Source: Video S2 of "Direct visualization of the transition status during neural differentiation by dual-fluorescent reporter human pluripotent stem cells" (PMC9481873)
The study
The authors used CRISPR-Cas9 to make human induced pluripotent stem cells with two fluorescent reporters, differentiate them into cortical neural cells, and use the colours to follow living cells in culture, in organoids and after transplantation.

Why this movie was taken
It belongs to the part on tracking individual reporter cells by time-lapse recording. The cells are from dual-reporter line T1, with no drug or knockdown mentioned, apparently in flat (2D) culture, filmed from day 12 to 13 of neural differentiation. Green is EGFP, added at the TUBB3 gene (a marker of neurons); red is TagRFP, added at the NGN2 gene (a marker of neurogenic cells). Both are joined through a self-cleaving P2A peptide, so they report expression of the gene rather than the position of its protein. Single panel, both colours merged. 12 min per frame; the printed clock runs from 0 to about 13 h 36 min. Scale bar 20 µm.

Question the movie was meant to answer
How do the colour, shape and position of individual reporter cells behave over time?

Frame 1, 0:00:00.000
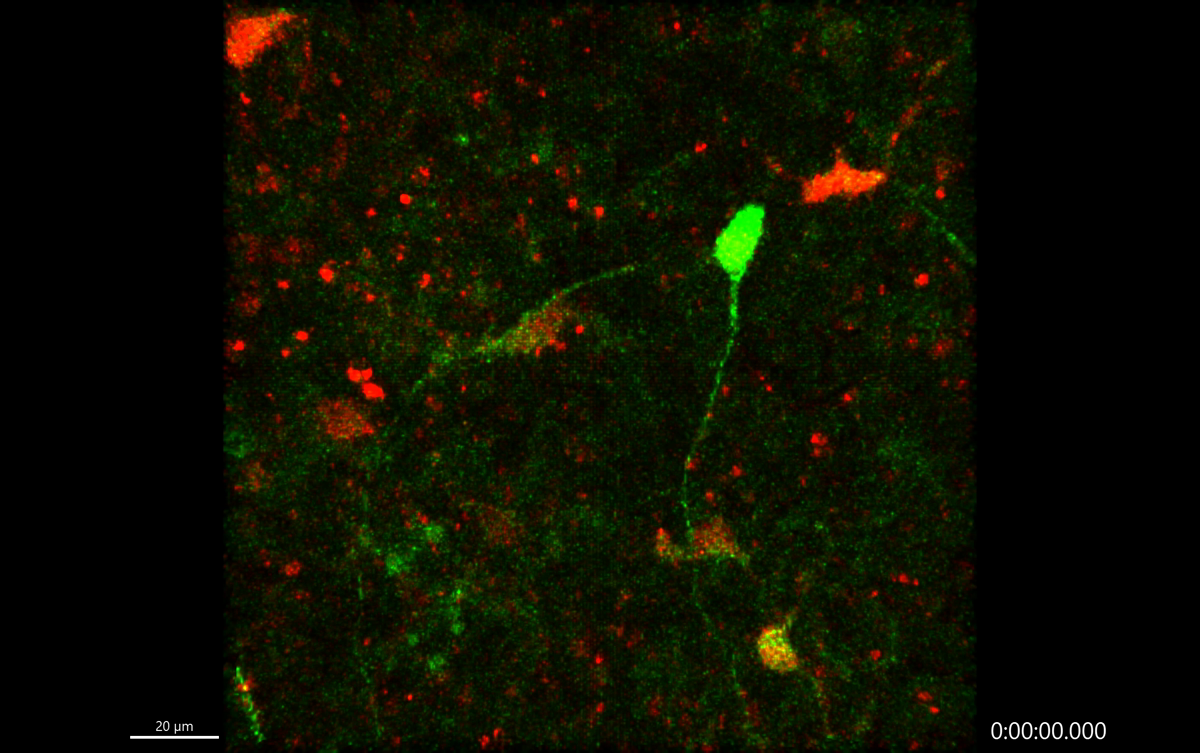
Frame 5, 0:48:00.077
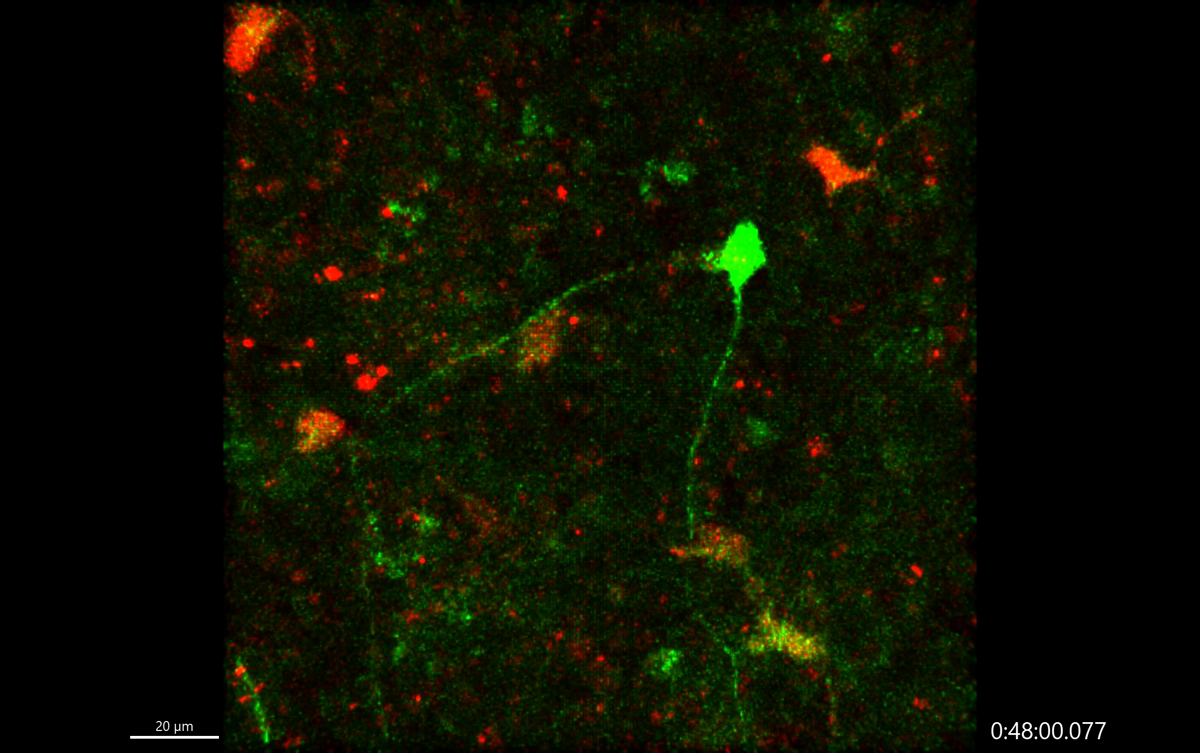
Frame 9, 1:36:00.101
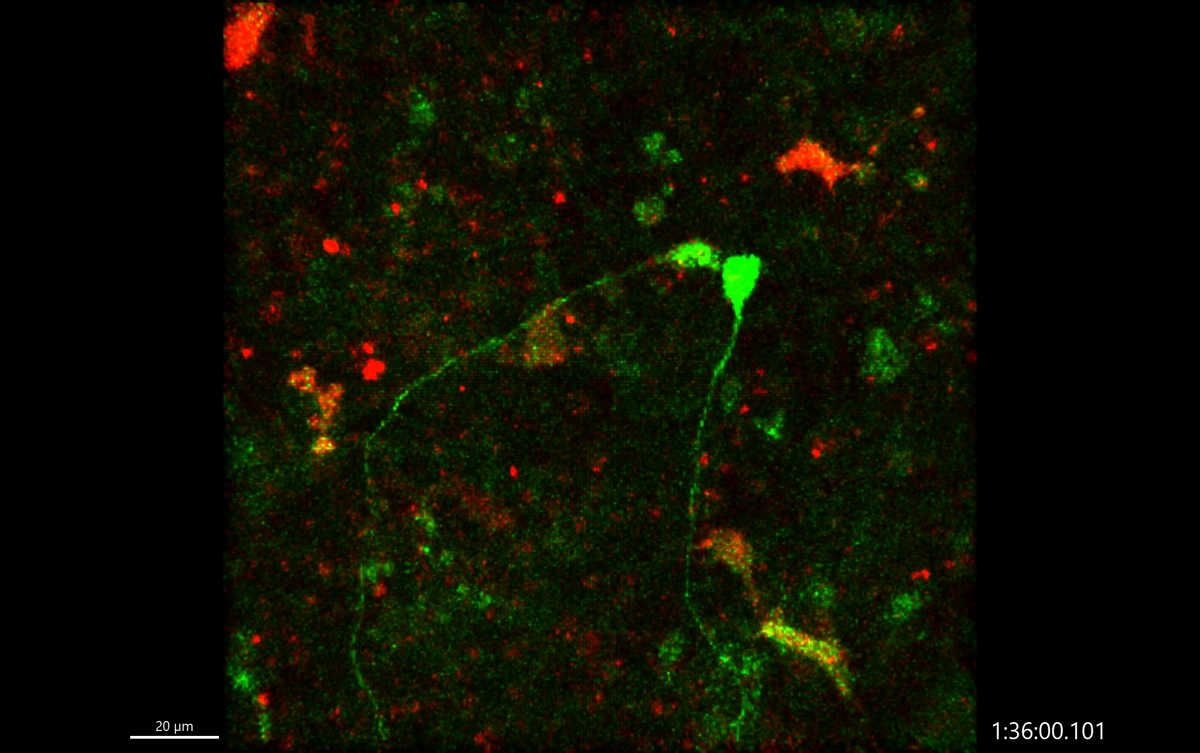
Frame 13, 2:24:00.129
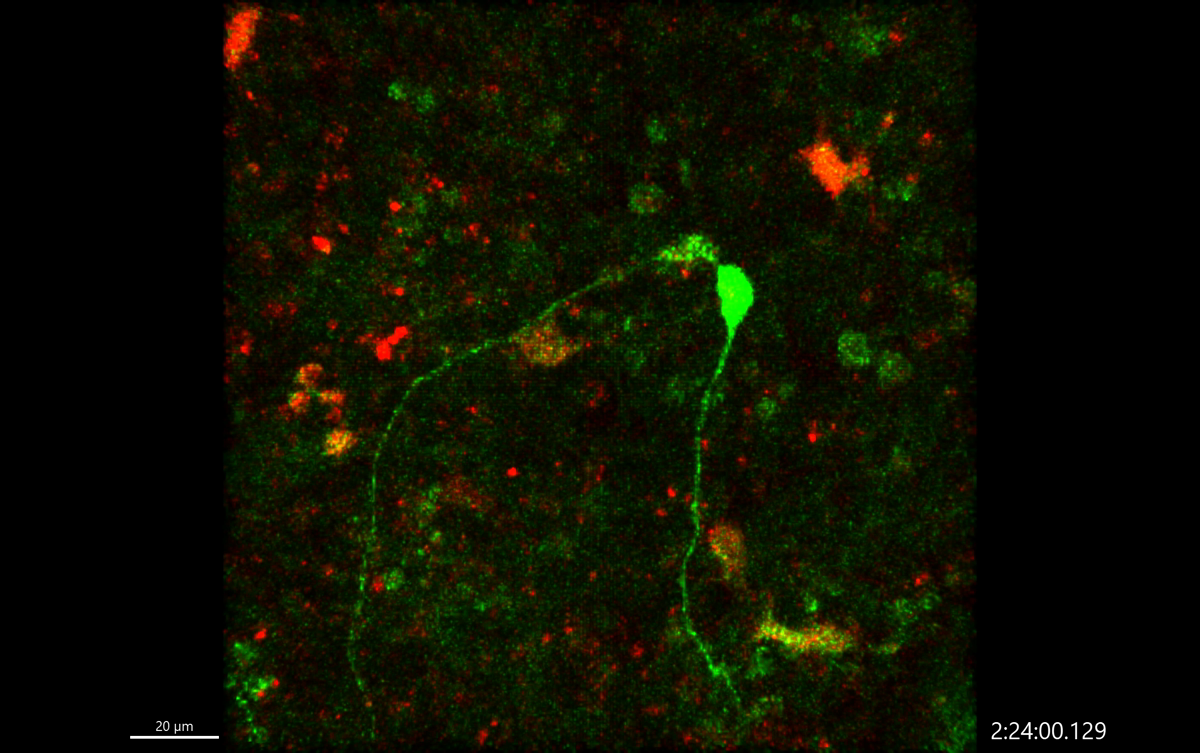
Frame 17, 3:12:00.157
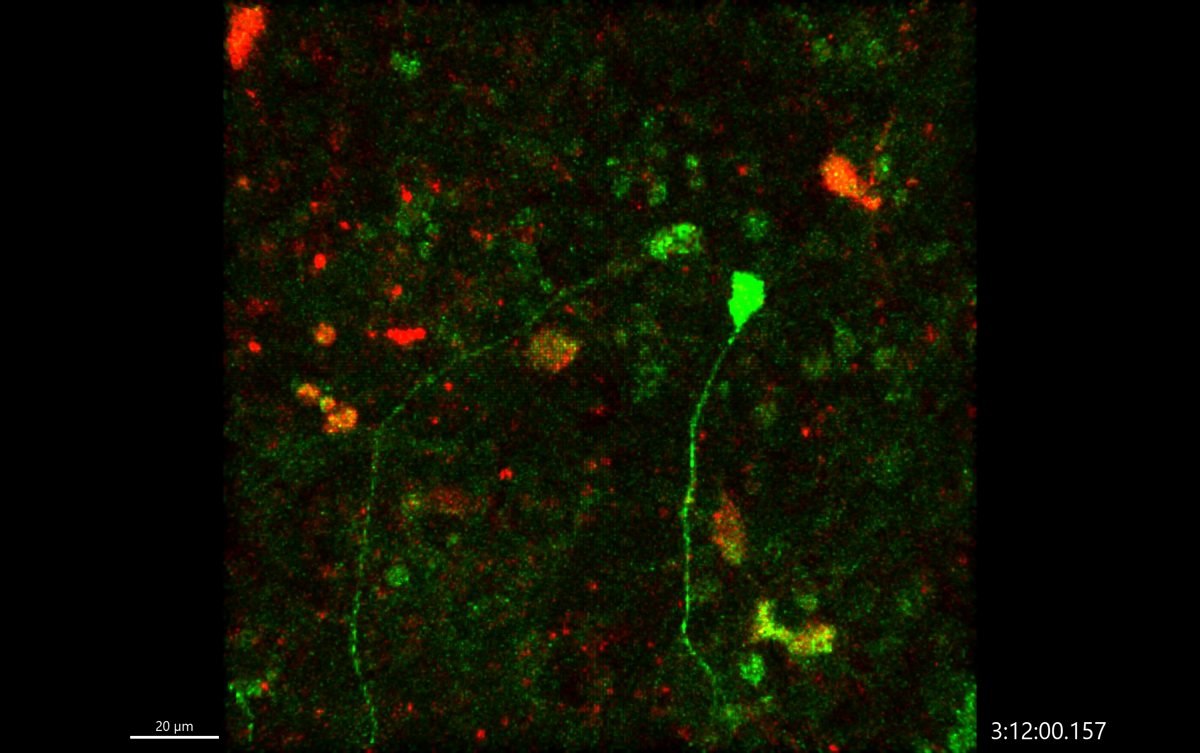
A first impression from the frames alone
A TUBB3-reporter gain runs through multipolar, polarised and depolarised states without following shape. Seen: this cell goes from almost pure TagRFP to a mixed signal. Its EGFP-to-TagRFP ratio in my notes rises from about 0.2 to about 0.7, while it passes through a crescent (4:00), a spindle (5:36), a multi-armed triangle (7:48) and a compact body (10:36). The edge cell shows no similar gain while in view, up to 5:36. Inference: the neuronal gene programme may advance on a slow clock that does not depend on momentary polarity, so a cell could become TUBB3-positive before it can hold a leading process. Focus, TagRFP bleaching and slow fluorophore turnover remain competing causes.

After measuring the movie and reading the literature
Red progenitor cell gains green while changing shape
One human stem-cell-derived cell that starts nearly pure red (NGN2 reporter) gains green (TUBB3 reporter) between about 2 and 8 hours while changing shape several times; the source paper already marks this cell as its example of a colour conversion, and one cell cannot show that the gain is independent of shape.

What cannot be tested comes first. A claim that TUBB3 gain ignores shape needs many converting cells, a constitutive marker and endpoint staining. This movie offers one converting cell out of two bright red cells, and the other is cut by the field edge. The shape claim therefore stays undecided.

The colour change is real. Followed through 69 frames, the cell's green-to-red ratio goes from 0.20 to about 0.6 by 8 h and 0.69 at the end. Green itself rises about 2.6-fold, while red puncta keep their brightness. Six segmentation settings, including unsaturated pixels only and a tight core that avoids dim green bodies next to the cell, give the same curve. The edge cell stays flat over 5.6 h while the target climbs. Among already mixed cells, one gains clearly, one modestly and one is flat.

The gain is a window, not a steady drift. It begins near 1.8 h (range 0.9-3.3) and ends near 7.6 h (7.0-8.0). The cell becomes clearly elongated only at 4.8 h, and the rate is the same before and during elongation (+11.1 per hour in both). In this cell, then, green did not wait for a spindle. Against the reader's idea, the gain stops about when the spindle is lost, is absent in the triangle and compact states, and its rate correlates with elongation. One event cannot turn either pattern into a rule. Green dims across the whole field after about 10-11 h, and correcting by background would make the gain continue, so even the plateau is uncertain. EGFP maturation and long-lived TagRFP blur timing further.

The core observation is the paper's own. Figure 4A marks this cell with an arrow at five times and calls it an R+ to G+/R+ conversion; the text notes that TagRFP can linger. Figures 1-3, S2 and S4 do not show this cell. No intensity curve or colour-versus-shape comparison appears in what I read. In mouse slices, Tubb3-GFP appears soon after mitosis, so early TUBB3 onset is unsurprising. In Video S1, none of three tracked red cells converted, though one drifted slightly greener, which fits the authors' word 'occasionally'.

Verdict: a real colour change, already published. The measured timing in one cell is a small addition, and the added claim about shape cannot be tested here.

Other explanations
1. TagRFP bleaching alone: excluded as main cause, since EGFP itself rises and puncta are constant; <3%.
2. Focus or thickness change: mean and area-summed green both rise while red stays nearly constant; red clipping weakens this argument, but unsaturated pixels give the same curve. About 10%.
3. Bleed-through or overlap: the edge cell is equally red without the gain; dim green round bodies do lie beside the target at f17-21, but a tight core (threshold 100, erosion 5) gives the same rise. <5%.
4. Gain coupled to polarisation: ends about when the spindle is lost, but starts before elongation; not excluded, about 25%.
5. Clock independent of shape (reader): fits the 2-4 h rise, not the plateau; not excluded, about 25%. The rest is undecidable from one cell.

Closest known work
Nearest: PMC9481873 (source, opened): same cell, same conversion, shapes visible. Left as new: only the measured time course of one cell (onset about 2 h, end about 7.6 h) and its order relative to elongation.
PMC2398773 (passages opened): live Tubb3-mGFP in mouse slices; GFP detectable on average 45 min after basal-progenitor mitosis, sometimes initiated in the progenitor. Same: live single-cell TUBB3 onset. Differs: mouse, timed from mitosis; I found no multipolar/spindle comparison in the passages read.
PMC3906029 (passages): Prdm8-mVenus rises in late multipolar phase. Differs: another gene.
PMC4231986 (passages; review): Neurog2 and Rnd2 required for the multipolar-bipolar transition; no TUBB3 kinetics in the passages read.
PMC3383999 (abstract only): Neurog2 and Ascl1 drive migration through Rnd proteins.

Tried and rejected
First edge-cell track failed on wrong seed coordinates; fixed from pixel blobs. M1 and M2 automatic tracks were captured by green neurons or lost; only M1 f6-52 used, M2 redone roughly with a green limit. Late EGFP decline not read as biology, as the whole field dims. Video S1 'dim red' track unstable, ignored. The rate-shape correlation is not counted as coupling because it is one smoothed event. My first draft called mixed cell M2 flat and said no green body lay near the target; both were corrected.

